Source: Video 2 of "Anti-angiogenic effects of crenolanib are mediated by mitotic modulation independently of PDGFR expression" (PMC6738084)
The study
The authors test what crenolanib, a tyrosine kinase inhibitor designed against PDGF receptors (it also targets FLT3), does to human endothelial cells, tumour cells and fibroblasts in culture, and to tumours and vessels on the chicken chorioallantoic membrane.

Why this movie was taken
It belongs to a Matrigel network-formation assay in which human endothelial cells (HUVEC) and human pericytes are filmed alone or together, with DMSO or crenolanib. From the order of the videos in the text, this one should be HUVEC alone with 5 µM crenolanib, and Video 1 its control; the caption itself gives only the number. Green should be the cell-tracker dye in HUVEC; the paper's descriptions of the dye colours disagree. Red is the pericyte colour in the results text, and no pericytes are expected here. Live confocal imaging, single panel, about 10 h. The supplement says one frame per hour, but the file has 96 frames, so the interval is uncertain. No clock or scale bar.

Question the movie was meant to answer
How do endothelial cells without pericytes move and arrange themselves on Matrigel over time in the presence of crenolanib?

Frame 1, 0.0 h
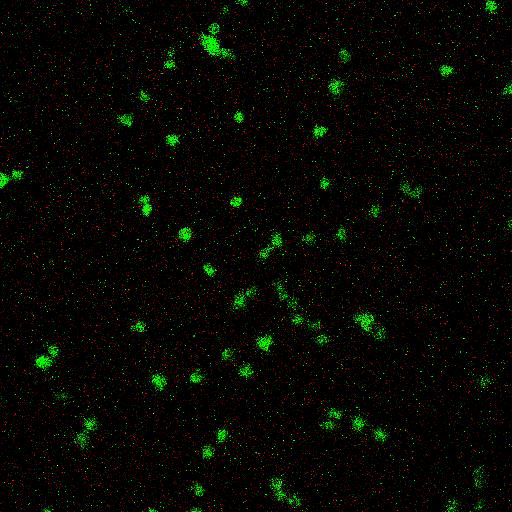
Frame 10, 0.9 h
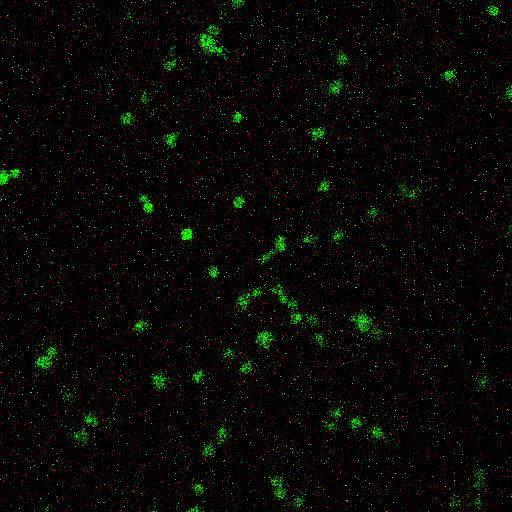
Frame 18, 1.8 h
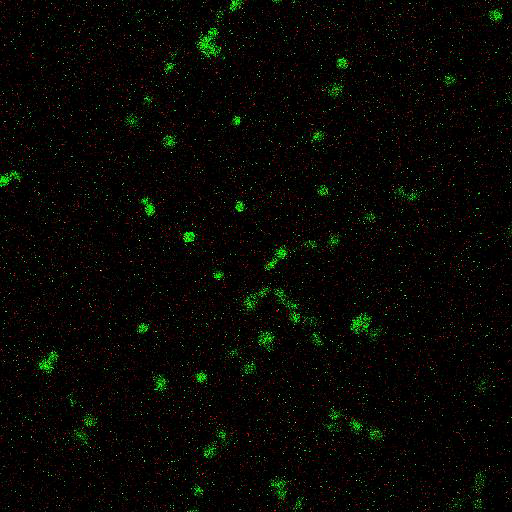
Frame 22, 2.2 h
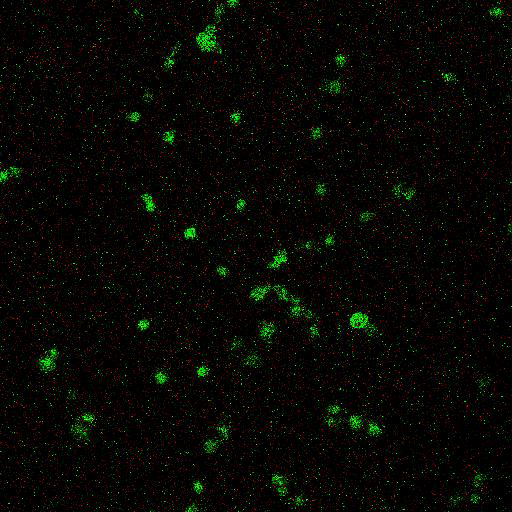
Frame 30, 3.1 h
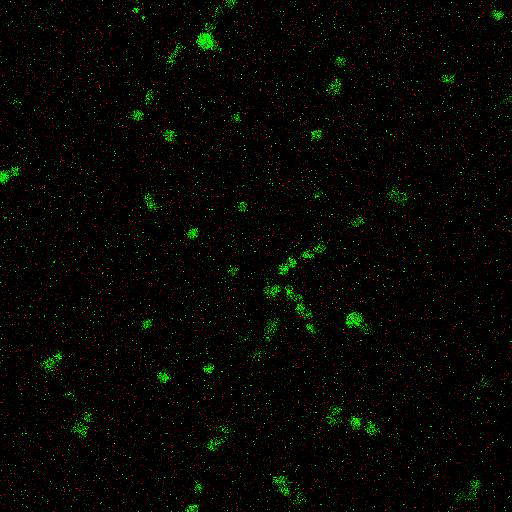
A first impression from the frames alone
A cell reverses direction before the upper file has fully parted, while its outer neighbour approaches it. Seen: the inner dim cell moves toward the hub until about 5 h, by roughly two diameters. It then turns round and recovers most of that sideways displacement by 9.1 h. The outward movement seems to start between about 5.4 and 6.5 h, before the file's gap is wide (clear by about 7.1 to 7.8 h). From about 8 h the outer cell edges inward, so the distance between the two roughly halves. Inference: my earlier idea that outward motion was recoil after the file broke does not fit this order well. An outward pull, partly from the neighbour, may have come first and helped the file to part; the cell would then have switched from one attractor to another. Early gel relaxation remains possible.

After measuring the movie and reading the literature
One vessel cell turns back toward its neighbours
In one drug-treated culture, a single blood-vessel cell that had been moving in behind a gathering cluster turned round halfway through the film and went back along the same line toward two neighbouring cells, shortly before the nearest cells of the cluster also turned outward.

This is one cell in one field, and the test that would settle its cause, displacement of beads in the gel, cannot be run. A second test, whether the cell turns before its file starts to fail, came out against the first reader's stronger reading.

Endothelial cells on Matrigel gather by pulling on the gel and each other. Here a small hub draws in files of cells. Beyond the upper file a dim cell follows inward and then turns back. That is seen: it goes from 118 to 92 px from the hub by frame 51 and back to 111 by frame 87, two to three cell diameters in and about 70% of that out. Uncorrected positions show the same return and cell width is stable. Of 34 tracked objects outside the hub, 10 moved inward by at least 15 px and only this one came back by 10 or more; a right-hand cluster came back 9.6.

The file is clearly parted only by about frames 66-75, so the turn precedes clear parting. But across 20 fitting windows the failing bond began to lengthen at frames 48-53 and the cell turned at 51-56; the cell was first in only 3. The file's outer pair turned outward at 60-62, later than the dim cell in all 20 windows, by 5-9 frames. The neighbour, really two cells that compact, sped inward only at 79.

Recoil after a completed break does not fit, because the pair nearer the gap should move first. Broad relaxation is weak: a cell 45 px away that had moved in 15 px returned 2-4. The return aims at the neighbour (32 against 31 degrees) rather than radially from the hub (45), though everything lies nearly on one line. My inference, a little under even odds, is that the cell lost its coupling to the hub and moved or was drawn to its neighbours. Local gel relaxation as the bond lengthened is almost as likely: timing, the retraced path and the cluster's return favour it. A pull by the neighbour is untested; it moved under 2 px in the first 18 frames. The idea that an outward pull opened the file is contradicted, since both sides of the gap were still moving inward.

The checked text, Fig. 1 and captions report only poor alignment; Supplementary Fig. 3 could not be opened. Neighbour-driven endothelial U-turns and breaking, retracting cords on Matrigel are known. What remains is a small new case, with nothing linking it to the drug.

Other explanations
1. Local gel relaxation as hub tension fell while the file bond lengthened, about 38%. For: lengthening starts with or slightly before the turn (15 of 20 windows before); same line retraced; file pair and right cluster also go outward within about 15 frames. Against: the file pair, nearer the gap, keeps moving in for 5-9 more frames; cell 18 hardly returns; the neighbour moves inward. A viscoelastic delay or a very local strand could rescue it. Untested without beads.
2. Recoil only after the file had broken, about 5%. Against: the turn precedes the clear gap (f66-75) by 10 or more frames. May explain the later outward motion of the pair and cluster.
3. Spontaneous reversal of a migrating cell, about 10%. For: endothelial U-turns are known (PMC6594931). Against: no other of 36 automatic tracks exceeds 6.4 px, and the heading matches the neighbour.
4. Drift, focus or identity error, about 2%. Against: raw motion persists, cells elsewhere move <=3 px, stable width, z-projected data, one continuous kymograph line.

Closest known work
Nearest in behaviour: PMC6594931 (passages read), frequent endothelial U-turns in aortic sprouts, explained by attraction between neighbours; differs in being inside elongating sprouts. Left as new: only the setting, one cell on Matrigel turning from a hub to a neighbouring pair.
- PMC6834294 (passages read): cells and Matrigel move together as an elastoplastic composite; long clusters break and retract; HUVEC included. Covers breakage and retraction; no single cell turning first in the passages read.
- PMC6327038 (passages read): HUVEC drag beads in Matrigel, deformation largely permanent, tensile tracks proposed between cells. Counts against large elastic recoil.
- PMC4133044 (passages read): endothelial pairs on compliant matrix interact, touch and retract through strain; no competition with a hub in the passages read.
- PMC6414652 (passages read): matrix stretch and recoil moves single cells suddenly forward; here the return is slow.
- PMC2599854: not available.

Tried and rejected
- Turn as an event ahead of bond failure: rejected; earlier in only 3 of 20 windows.
- 'Pull opened the file': rejected; the file pair was still moving inward.
- Stage drift and noise: rejected.
- Broad recoil around the hub: rejected as sole cause (cell 18), though the right cluster's 9.6 px return speaks for a partial shared component.
- Earlier 8-14 frame lead over the file pair: narrowed to 5-9 by matched windows.
- Early change point of the right cluster (f42-48): an arrest; real outward motion from about f65.
- Video 6 large reversals: tracker jumps; Video 4 hit is a real touch-and-part pair.
- Other apparent returns in a check (objects 6, 21, 28, 0): these never moved in >7 px, so they are outward drifts, not reversals.
- Crenolanib effect: not testable from one field; the control is much denser.

